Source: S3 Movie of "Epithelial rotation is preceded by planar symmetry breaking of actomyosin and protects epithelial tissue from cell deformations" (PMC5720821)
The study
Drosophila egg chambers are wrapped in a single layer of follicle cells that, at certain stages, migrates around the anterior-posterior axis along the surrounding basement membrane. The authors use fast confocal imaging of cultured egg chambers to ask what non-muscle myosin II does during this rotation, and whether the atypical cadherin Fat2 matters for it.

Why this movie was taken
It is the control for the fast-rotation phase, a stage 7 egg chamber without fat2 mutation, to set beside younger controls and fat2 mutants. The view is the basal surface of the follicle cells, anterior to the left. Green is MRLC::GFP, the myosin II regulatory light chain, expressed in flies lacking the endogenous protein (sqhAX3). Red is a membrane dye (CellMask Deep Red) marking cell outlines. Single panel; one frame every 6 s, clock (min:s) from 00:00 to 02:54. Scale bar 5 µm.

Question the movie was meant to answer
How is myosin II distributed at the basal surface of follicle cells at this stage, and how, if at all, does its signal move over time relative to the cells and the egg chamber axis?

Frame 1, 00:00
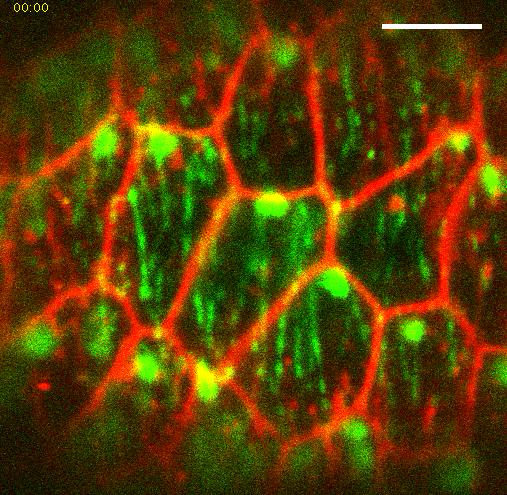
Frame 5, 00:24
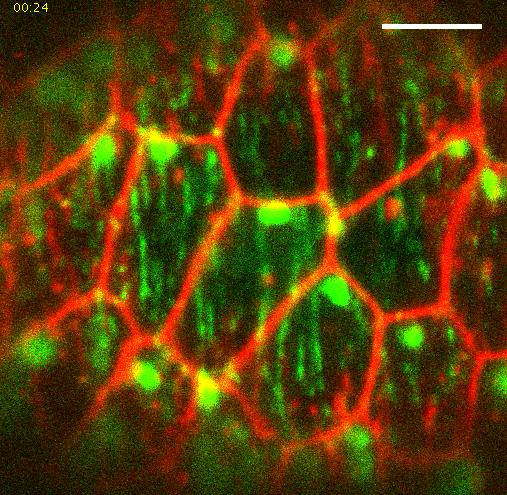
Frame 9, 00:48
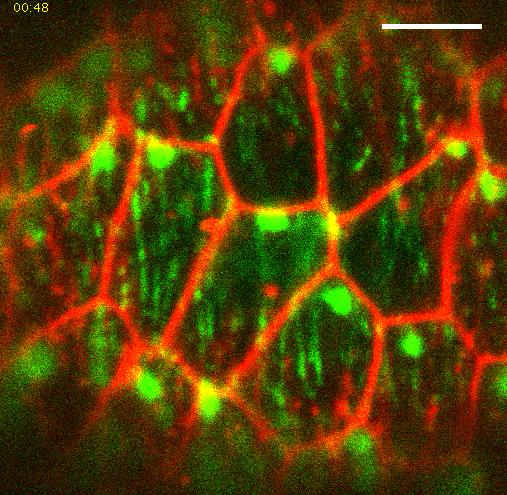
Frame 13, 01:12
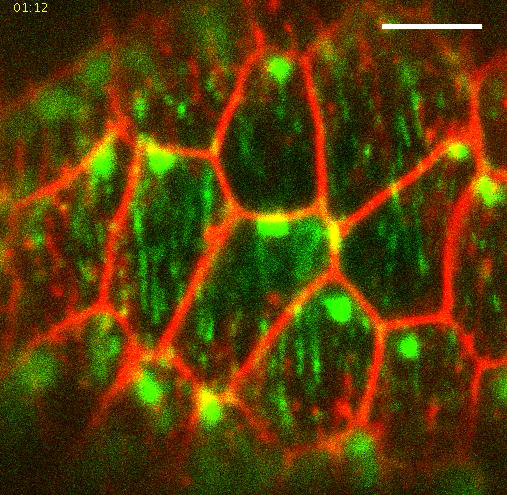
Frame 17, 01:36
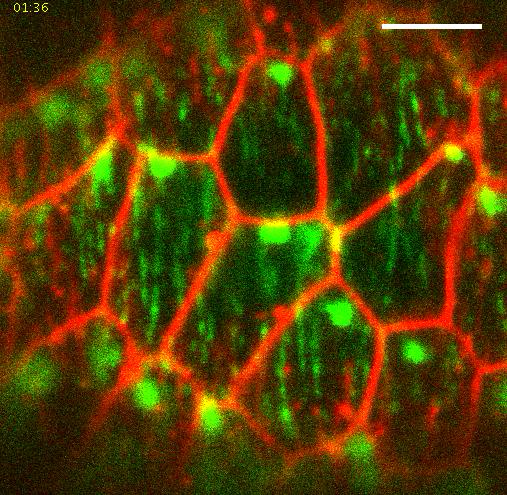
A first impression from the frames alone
Two myosin pools move in opposite directions relative to their cell. As the outlines advance, many fine streaks and dots hold nearly still, so in the cell's own frame they slip rearward, while the compact body in the same cell moves forward. One protein therefore occupies two pools with different mechanical coupling. The streaks probably sit on matrix-held actin bundles, since basal bundles are known to attach through integrins. What carries the body is unknown.

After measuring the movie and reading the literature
Myosin streaks lag while rear myosin body keeps pace
In one crawling fly egg chamber, fine myosin streaks moved forward more slowly than the bright myosin blob at the rear of the same cell in 5 of 5 cells compared, so they slipped back inside the cell; the source paper and a later study already account for most of this.

Two tests come first because they limit everything else. Motion against the basement membrane cannot be measured, since nothing marks it. And repetition failed where it could be tried: in slow rotation (S2) streaks slipped rearward beyond error in 1 of 5 cells, and no second fast-rotation myosin control is supplied.

Within this movie, the difference between the pools is real. Cells move downwards. In 5 of 5 cells compared, the bright body near the rear moved faster than the fine streaks, in 19 of 20 time blocks; 4 of 5 cells pass a four-block t-test. Mean streak slip relative to the outline was rearward in 6 of 6 cells, 0.07-0.39 µm/min, but only one passes the same strict test. Synthetic motion was recovered correctly.

The title goes too far. Bodies mostly keep pace with the cell; a forward excess beyond two standard errors appears in 3 of 7 and could reflect curvature, because trailing outlines advance more than leading ones. Streaks are nearly still only in the right and top-right cells. In the anterior neighbour, named as a clearest case, they travel at 74% of cell speed. Slip also fades as the tissue slows.

Cause is untested. Anchored, treadmilling stress fibres fit best: PMC8610420 shows, at this stage, stationary front adhesions and a terminal adhesion sliding with the trailing edge. But anchoring alone does not explain the stalled CK666 chamber, where streaks still move towards central bodies, in 14 of 16 lower and 13 of 16 upper blocks. Nor does it explain strong retrograde bias at stage 1/2, before most chambers rotate. Active flow probably contributes; that is inference.

The source paper already has most of this. It reports small dots moving against rotation and large dots at the lagging end, plots the former per cell, and draws both in one migrating cell in Fig 4F. Its methods register membranes before scoring direction, so its retrograde motion is this cell-frame slip. I found no comparison of the pools' speeds.

What is left is modest: the same-cell speed difference, and a frame caution. Of 112 long-lived spots, 91 go rearward relative to the cell but only 40 in the lab frame. Short-lived fast dots are under-sampled, the lab frame may not be the matrix frame, and the stage 1/2 and CK666 results argue against generalising. A collagen IV label would decide. Partly confirmed, already known in kind, low interest.

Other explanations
1) Active actomyosin flow towards the body, with or instead of anchoring: about 50% that it contributes (overlaps the main reading). For: S9 with bodies masked, lower-half streaks move up in 14 of 16 blocks and upper-half streaks down in 13 of 16, outlines at 0 to -0.34 px/frame; stage 1/2 chambers, mostly not yet rotating (S5 Fig A), show retrograde ratios as strong as stage 7 (P=0.76, S4 Fig). Against: only 40 of 112 S3 spots move rearward in the lab frame. Five S9 half-blocks run the other way.
2) Turnover at streak ends rather than translation: about 40% as a contributor; correlation at lag 5 falls to about 0.3-0.6 and most spot tracks last only 1-2 frames. Not separable here.
3) Estimator, mask or drift artefact: about 8%; synthetic motions recovered and common drift cancels in same-frame comparison.
4) Curvature or height parallax: about 15% for streak slip, about 50% for the small forward excess of bodies, since trailing outlines moved 34 px but leading ones 20-24 px.

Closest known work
PMC8610420 (opened) is nearest: same tissue and stage, MRLC and CellMask; stress fibres treadmill, front adhesions stay fixed on the basement membrane, a terminal adhesion slides with the trailing edge. It separates adhesion types; large myosin bodies were not mentioned in the passages read. PMC5720821 (source, opened): both pools described and drawn, motions not compared. PMC12424739 (opened by keyword only): only references returned. PMC9576270 (abstract only): Fat2 at trailing edges. Left as new: only the measured same-cell velocity difference (5 of 5 cells, one movie) and the lab-frame versus cell-frame spot count.

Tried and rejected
Whole-frame red correlation (22.6 px) underestimated outline motion. The intensity body tracker was jittery and was replaced by cross-correlation. The headline 'opposite directions relative to the cell' was dropped: body forward excess is clear in only 3 of 7. The claim that the anterior neighbour is a clearest case was dropped: its slip is second weakest of six. My first draft misread one S2 cell as forward slip; S2 moves up, so that cell is rearward, and the count is 1 of 5. S9 was remeasured with bodies masked; the inward flow remained but weaker, with upper blocks at -0.5 to +0.94 px/frame. Global drift as the cause was rejected.

